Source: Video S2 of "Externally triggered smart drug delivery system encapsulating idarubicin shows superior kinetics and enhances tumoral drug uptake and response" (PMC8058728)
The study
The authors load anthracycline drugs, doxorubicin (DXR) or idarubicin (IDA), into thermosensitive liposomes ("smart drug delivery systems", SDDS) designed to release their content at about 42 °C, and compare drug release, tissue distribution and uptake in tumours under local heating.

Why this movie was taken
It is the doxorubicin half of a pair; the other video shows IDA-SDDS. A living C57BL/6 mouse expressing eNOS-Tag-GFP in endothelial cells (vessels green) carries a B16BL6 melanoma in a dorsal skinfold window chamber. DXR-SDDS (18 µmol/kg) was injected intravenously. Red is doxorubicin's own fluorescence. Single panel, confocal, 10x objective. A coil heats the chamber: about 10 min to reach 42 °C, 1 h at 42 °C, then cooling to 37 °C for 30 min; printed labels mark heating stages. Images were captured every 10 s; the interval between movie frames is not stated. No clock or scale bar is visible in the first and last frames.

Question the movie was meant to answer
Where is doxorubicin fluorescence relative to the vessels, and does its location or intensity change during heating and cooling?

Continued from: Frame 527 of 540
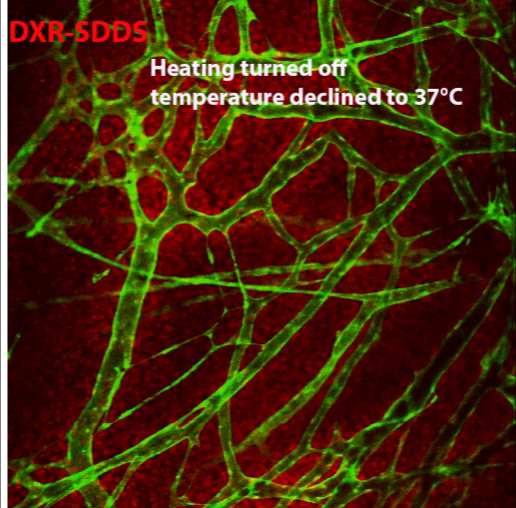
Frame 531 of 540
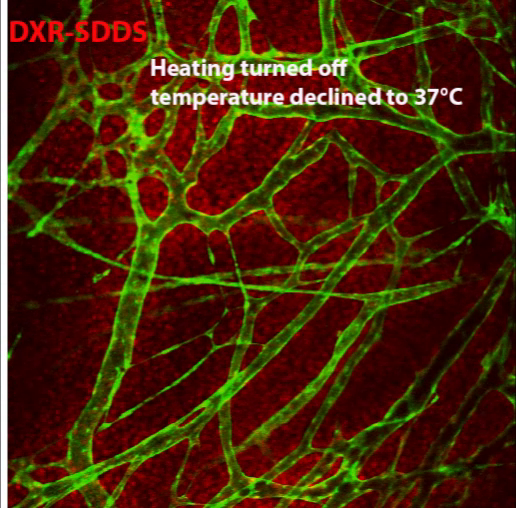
The melanoma's retained doxorubicin shows no lasting change over these few late-cooling frames. The specks in the mesh loops and the large space beside them end with the same pattern and brightness, lumens stay weakly tinted, and the spaces around the finest branches and on the right remain darker. Drug bound to DNA or trapped in organelles still fits best, but so short a stretch adds little to the retention test.

The outer part of the looped mesh dims for about one frame and then returns with the same branches, so the tissue probably dipped through focus again and the endothelium stayed intact. Drug signal still lines the outer edge of the arching vessel and the rims of the mesh loops after this recovery. That agrees with drug held in or tightly against the vessel wall, although overlap of the wall's GFP with bright neighbouring tissue could produce the same rim.

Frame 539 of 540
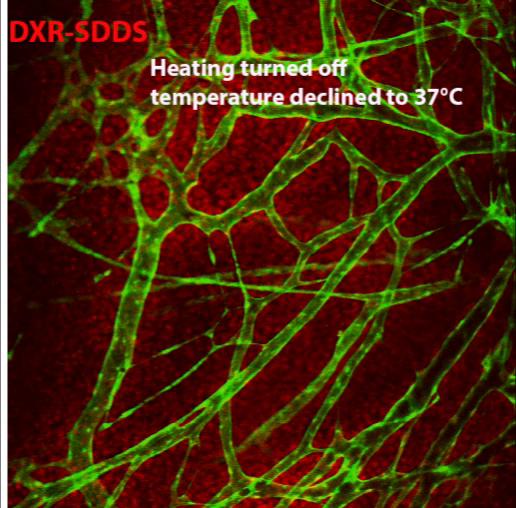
The melanoma ends the cooling phase still holding most of its released doxorubicin, and its wide vessels remain darker inside than the tissue around them. The specks in the large space beside the looped mesh and in its inner loops keep their pattern and brightness, and right-hand spaces remain darker.

The outer mesh loses GFP gradually over these frames, and the drug signal in the tissue around it dims slightly too. Vessels on the opposite side stay sharp or gain a little. Both signals falling together in one corner points to a slow tilt out of focus rather than local drug loss or endothelial damage, although the movie stops before the mesh recovers.

Across the whole movie, doxorubicin first brightened in blood during warm-up, then built up slowly and unevenly outside the vessels while lumens turned from brighter to darker than tissue. On cooling, blood signal fell further, while tissue lost only about a tenth. Cellular binding or trapping probably explains this retention, but nuclear uptake was never resolved.

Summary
Endothelial eNOS-GFP outlines the melanoma's blood supply, and doxorubicin's own fluorescence reports where drug is, though quenching in liposomes and on DNA makes it an imperfect measure of amount. If each frame is one 10 s capture, the movie spans about 90 min. Early in warm-up, drug was a faint tint in wide lumens and the tissue was dark (frames 1-40). Lumens then brightened (from about frame 40-46), and a tissue haze followed (from about frame 54, 9 min), both before the 42 °C label (frame 67). Heat-triggered leakage inside vessels, then diffusion across endothelium, would explain this order. Lumen signal nearly levelled by frame 100 while tissue kept rising; tissue outshone the upper-right trunk by about frame 180 and the long branch by about 210. The haze became cell-scale specks, probably cellular uptake, and the rise then slowed. After heating stopped (frame 377, 63 min), lumens darkened further, while tissue lost only about an eighth of its added signal. Vessels stayed continuous; repeated dimming of the mesh came from tissue moving through focus.

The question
The movie answers it largely. Doxorubicin shifted from signal in lumens (brightest relative to tissue near frame 73) to signal outside vessels during 42 °C heating (frames 147 to 375), strongest next to the walls. On cooling it stayed mostly in tissue (frames 447 and 539) while the lumens became dark channels. In the same melanoma model, others saw the same order with doxorubicin liposomes: release in blood, uptake by endothelial and tumour cells, then cleared lumens [PMC4628091].

What remains open is mechanism and cellular location. No unheated control or empty-liposome baseline appears here, so heat dependence rests on timing. Nuclei are unmarked. Slow focal change exaggerates some lumen darkening, and the small tissue loss could be washout, bleaching or drift. In the paired idarubicin movie, the field reaches half its final drug signal about 40 frames after 42 °C is announced, against about 70 here. That fits faster idarubicin uptake, but these are two tumours with unknown display scaling.

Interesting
1. The wide vessels look about 20-40% broader at the end than at the start, mostly late in heating and in cooling, so my notes on steady calibre hold only over short intervals. Dilation is possible, but the focal plane also moved toward the vessels' widest section. One capillary beside the left-hand trunk is continuous to frame 223, shortened by frame 319 and an isolated fragment at the end, which could mean regression or tilt; another gap there partly reappears. Confidence is low. Z-stacks with a plasma tracer, plus heat-only and drug-only controls, would test both.

2. Drug stays patchy: cuffs along vessels are brightest, the middles of broad spaces are dimmer, and the spaces around the finest branches and on the right remain darkest. Steep doxorubicin gradients away from vessels are known in other tumours [PMC2770566], but perfusion, permeability, cell density or depth could also contribute. I am fairly sure of the pattern, not the cause. Flow imaging and depth-corrected stacks, followed by drug measurements in sections, would help.

3. Drug signal dots vessel walls, first along the long branch (by about frame 200), later along the mesh and left-hand trunk. Endothelial cells or pericytes may take up drug early, which could damage vessels. Confidence is moderate for the signal and low for cell type. Higher-resolution imaging with nuclear and pericyte markers, then later apoptosis staining, would test this.

